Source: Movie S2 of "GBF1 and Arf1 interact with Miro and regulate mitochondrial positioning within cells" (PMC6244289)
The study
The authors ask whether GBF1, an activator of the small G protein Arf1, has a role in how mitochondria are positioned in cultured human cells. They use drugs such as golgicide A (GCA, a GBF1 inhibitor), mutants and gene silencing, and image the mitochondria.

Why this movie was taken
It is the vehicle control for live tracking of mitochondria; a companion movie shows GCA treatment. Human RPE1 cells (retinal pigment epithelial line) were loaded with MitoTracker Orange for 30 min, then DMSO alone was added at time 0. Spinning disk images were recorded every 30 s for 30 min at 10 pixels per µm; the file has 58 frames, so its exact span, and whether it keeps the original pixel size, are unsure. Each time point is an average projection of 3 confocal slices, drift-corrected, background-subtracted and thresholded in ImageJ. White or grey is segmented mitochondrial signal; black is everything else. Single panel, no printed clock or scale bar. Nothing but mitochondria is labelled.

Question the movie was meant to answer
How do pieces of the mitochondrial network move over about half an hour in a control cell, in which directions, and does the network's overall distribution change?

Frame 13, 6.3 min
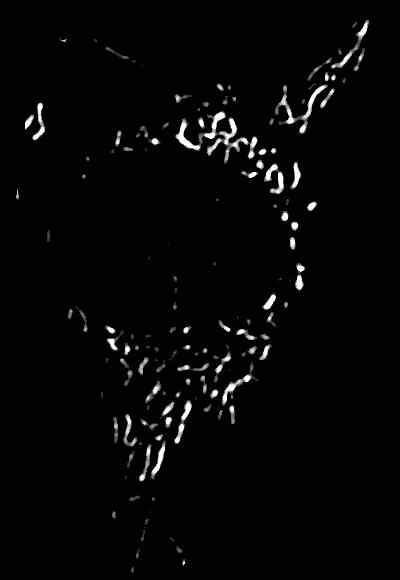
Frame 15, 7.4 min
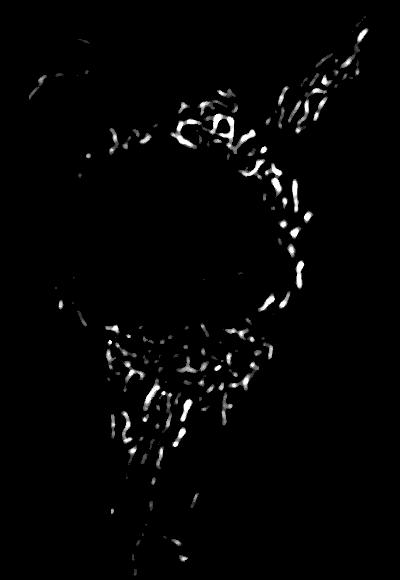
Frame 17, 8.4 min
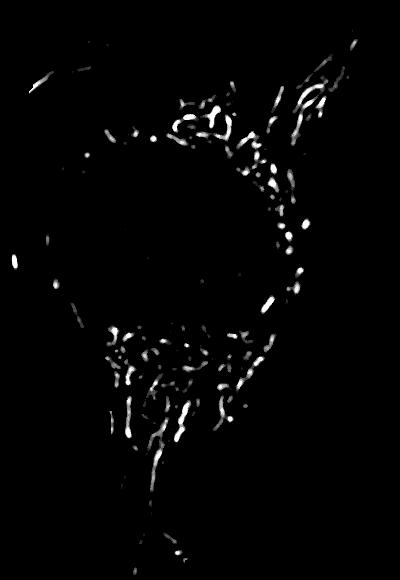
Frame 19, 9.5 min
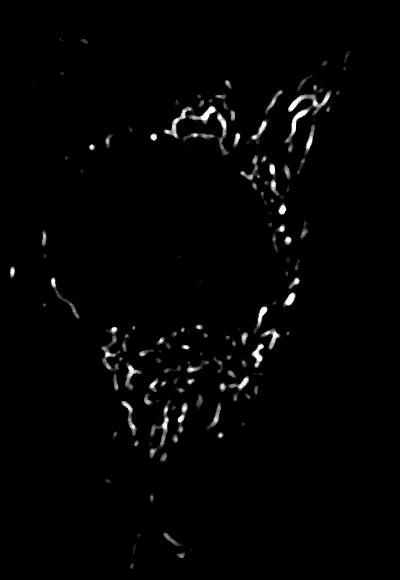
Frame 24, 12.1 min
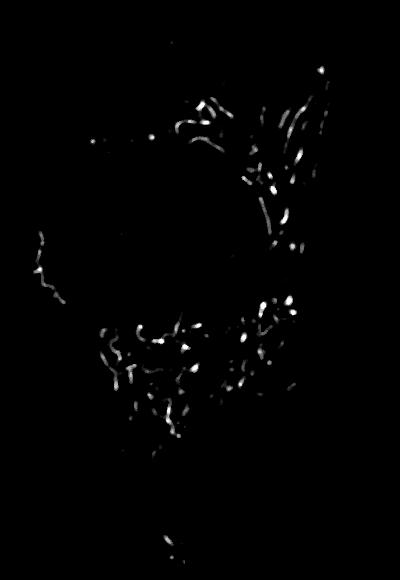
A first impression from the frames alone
A control cell withdraws the mitochondria of one extension as a group, in two phases separated by a pause. Seen: the outer mitochondria and those behind them draw inward together at 6.3-9.5 min, change little in net position, then draw in again at 13.7-17.9 min. The bundle also swings from oblique toward nearly tangential to the presumed nucleus. The end lies farther in at each refocused view (0.0, 13.2, 18.4 min), so fading alone does not explain it. Inference: a retracting cell process or a sliding microtubule bundle probably carries the mitochondria; coordinated dynein pulling is the alternative. A migrating cell's tail retracting, the start of cell rounding and light stress are all possible. It matters because the study reads mitochondrial position: cell-shape change could produce inward movement in DMSO, with no GBF1 inhibition.

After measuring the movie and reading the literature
Untreated cell pulls in mitochondria from its arm
In the one control cell shown, the mitochondria in one long arm move inward together by about 11 micrometres over about 20 minutes at an uneven pace, about as far as those in the one drug-treated cell shown, but the movie cannot show whether the arm itself is shrinking.

What cannot be tested comes first: only mitochondria are labelled and only one control cell is available, so neither the cause nor the frequency of this event can be settled here.

The upper-right arm of this DMSO-treated RPE1 cell does lose its mitochondria inward. Pieces shift toward the cell body in adjacent frames. Patch medians are inward in 37 of 40 usable intervals and sum to +114 px with the refocus jumps left out, roughly 11 µm if the file keeps 10 px/µm. A rigid fit to the rest of the cell predicts 8 px in the opposite direction, so drift or rotation of the whole cell is not the cause. The bundle also swings from about 58° to 88°.

The file has strong fading cycles with focus jumps. These move the apparent tip, but the outer limit still falls from about 194 px at frame 1 (clipped) to 144 and 82 at refocused frames 26 and 36.

The timing needs loosening. Withdrawal begins by about frames 5-11, slows at 12-14, quickens at 15-18, slows at 19-22 without fully stopping, and is fast at 26-29. Shuffling gives p = 0.03 for grouped speeds, but that test was chosen afterwards and may reflect a general speed-up. "Uneven" is safer than "two phases with a pause". Nor is it one arm only: the lower extension empties and the 90th-percentile radius falls from 242 to 148 px, some of which may be fading.

A retracting process or sliding bundle fits the shared movement, swing and low speed. Dynein pulling on tracks that stay remains open: a small spot at the outer end moves slightly outward and then stays, and an object beyond the old bundle from frame 46 may mean that a process persists. Outer pieces were faster than inner ones in 25 of 39 intervals (p = 0.056), so sliding and shortening cannot be told apart.

In the one GCA cell shown, a bundle withdraws about 106 px by a similar but not identical measure. That does not overturn the paper's averages over four cells. It raises the possibility that tracking against the final centre of mass counts carried mitochondria as retrograde.

The paper plots this movement in Fig. 2A without discussing it in the passages read; its no-shape-change statement rests on fixed cells. Retraction of narrow processes is ordinary, and shape control for mitochondrial mapping is established. I found no paper with this exact case in a short search. A membrane or tubulin label in many DMSO cells would decide it.

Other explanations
1. Coordinated dynein pulling along tracks that stay (about 35%). For: the outer spot that stays behind; a similar distance under GCA, where the paper attributes movement to dynein. Against: the bundle turns, and speed is low, though tug-of-war could slow it. It can also act together with a sliding bundle.
2. Loss of dim distal mitochondria by fading or focal drift as the main cause (about 10%). For: strong fading and focus jumps, which do distort the tip in frames 19-25, and may exaggerate the compaction. Against: displacement in adjacent frames and an end farther in at refocused frames 26 and 36.
3. Whole-cell drift or rotation (under 5%). Tested and against: the fit predicts -8 px, outward.
Triggers, not exclusive of the above: light stress, early rounding or ordinary migration. No light dose or viability test is available, so they cannot be separated.

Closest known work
Nearest is the source itself, PMC6244289 (opened): same movement plotted as retrograde tracks. Left as new: only the description of it as a group withdrawal with a swing, at uneven speed, in a control cell.
PMC5793800 (passages opened): Y-shaped micropatterns fix cell size and shape because variable morphology makes mitochondrial distribution variable. Same caution; differs in not following a withdrawing process.
PMC12313994 (passages opened): mitochondrial position scales with cell size through TRAK2 mRNA targeting. Same link between geometry and position; differs in mechanism, and no group withdrawal in the passages read.
PMC8896832 (passages opened): bulk movement of microtubules and mitochondria in fly ovary, driven by cortical dynein. A precedent for carriage; different cell type and several times faster (118-140 nm/s).
PMC10881163 (listing only): fibroblasts show irregular, abrupt retractions of a narrow trailing edge; mitochondria not mentioned there.

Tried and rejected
Whole-cell drift or rotation (fit predicts -8 px). Pure fading. Two clean phases with a full stop. My own first claim that the bundle shortens: 25 of 39, p = 0.056, withdrawn to not established. Tip position by uppermost pixel, corrupted by fading and by the object at frame 46. Displacement across 25→26, 35→36 and 45→46 (correlation 0.44, 0.51, 0.46), left out of the +114 px sum.

